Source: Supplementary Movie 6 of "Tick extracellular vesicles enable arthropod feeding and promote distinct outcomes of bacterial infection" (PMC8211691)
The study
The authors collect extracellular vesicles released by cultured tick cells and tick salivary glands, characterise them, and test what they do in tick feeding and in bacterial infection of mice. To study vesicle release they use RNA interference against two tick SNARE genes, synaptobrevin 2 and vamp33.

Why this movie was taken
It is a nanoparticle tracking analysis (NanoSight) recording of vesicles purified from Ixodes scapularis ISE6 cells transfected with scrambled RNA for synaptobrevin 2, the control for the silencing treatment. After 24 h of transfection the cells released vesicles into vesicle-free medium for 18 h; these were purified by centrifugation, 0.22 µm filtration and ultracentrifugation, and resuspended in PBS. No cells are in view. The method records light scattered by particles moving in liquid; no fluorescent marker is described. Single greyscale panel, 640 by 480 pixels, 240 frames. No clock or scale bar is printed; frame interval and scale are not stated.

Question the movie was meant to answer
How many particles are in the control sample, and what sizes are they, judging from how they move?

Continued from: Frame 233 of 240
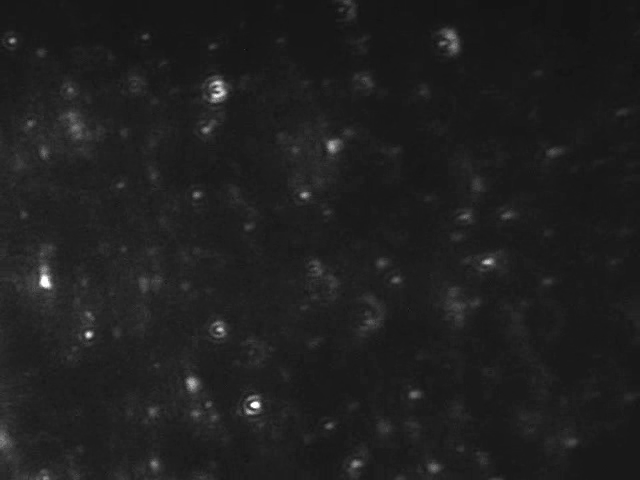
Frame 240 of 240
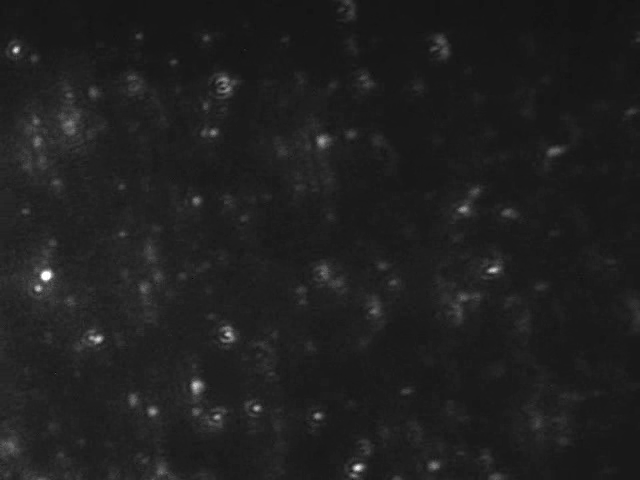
The purified tick-cell particles end the recording as they began it, diffusing independently with no lasting clumps, and two doubtful overlaps have now come apart. At mid-left, a smaller particle emerged beside the very bright one, swung beneath it and edged away to the lower left, so overlap is more likely than firm attachment. In the upper left, the compact particle slid out below the "3"-like pattern, which dimmed, confirming two particles there and ruling out fusion.

New crowding replaces them: the stacked pair to the lower right of the mid-left particles closed in and turned side by side within one ringed pattern, still unresolved when the movie stops. Above the large particle near the bottom, a ringed neighbour nearly vanished for one frame and recovered, while the large one dimmed, brightened and dimmed again, so brightness remains a poor measure of size.

Abundance shows no clear change. The control supplies a stable, well-dispersed baseline, but absolute size and concentration, and any effect of silencing, need calibrated tracks and the matching treated sample.

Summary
Cultured tick ISE6 cells released these particles, which were purified into PBS before the recording, so the movie shows the product of secretion, not release itself. SNARE-driven membrane fusion is a plausible route for some of them: in human cancer cells a SNARE complex fuses multivesicular bodies with the cell surface to release exosomes [PMC10497535]. That step is not seen here. No clock is printed, so times are frame numbers.

Through frame 240 the particles wander with no net drift beyond chance, and their mean squared displacement grows in proportion to elapsed frames, as simple diffusion predicts. Many close pairs form and part: the upper-left pair overlaps at frames 64 and 123, is resolved at 171, overlaps again near 217 and is resolved at 240. A stacked pair farther down is still unresolved at the end. Some particles fade and sharpen gradually as they probably cross focus; others jump in brightness between consecutive frames. Abundance is steady, and no lasting clumps appear.

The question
Partly. About 120 particles per field are detectable throughout, roughly 60 of them clearly bright, with no upward or downward trend. The number depends on the brightness cut-off, and concentration also needs the imaged volume and dilution. Scatter does not tell vesicles from protein aggregates [PMC12281464].

Sizes can be given only relative to one another. Among well-tracked particles, diffusion rates spread somewhat more widely than one size would produce by chance. The large particle near the bottom diffuses at somewhat under half the typical rate, which suggests roughly twice the typical hydrodynamic diameter. Other work found tick salivary vesicles of 30–200 nm by cryo-electron microscopy [PMC7378379], but absolute diameters here need frame interval, scale, temperature and viscosity.

The matching silenced recording (Supplementary Movie 7) shows fewer particles, about half at a fixed brightness cut-off but only about a fifth fewer when scaled to camera noise. The other scrambled control (Movie 4) shows well over one and a half times as many as this one. Field counts without dilution and camera settings therefore cannot measure a silencing effect.

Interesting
First, some particles flicker strongly with little sideways movement. The large particle near the bottom can be followed through all 240 frames: its signal is almost unrelated from one frame to the next, and it also weakened for about frames 166–205 as its "3"-like pattern shrank to a compact spot, then partly recovered. The slow change fits depth. The fast one could be tumbling of an irregular particle, interference or uneven illumination. Confidence is high in the flicker, low in its cause. Cryo-electron microscopy and depolarised light scattering, with spherical bead controls, would test it.

Second, neighbours repeatedly meet and part, suggesting weak attraction between particles in PBS. One mid-left pair stayed close from about frames 80 to 121. Two independent particles would do so only occasionally, but among many pairs one such case is not surprising, so tethering is possible but not needed. I am moderately confident in the lack of aggregation. Measuring pair separations across dilutions and salt concentrations, ideally with depth tracking, would help.

Third, bright and faint scatterers coexist. Brighter ones tend to diffuse a little more slowly, in line with larger size, though the link is weak and depth also alters brightness. They may include different vesicle classes or co-purified protein; confidence in a mixed composition is low. Fluorescent membrane labelling, detergent sensitivity and density-gradient separation could distinguish them.

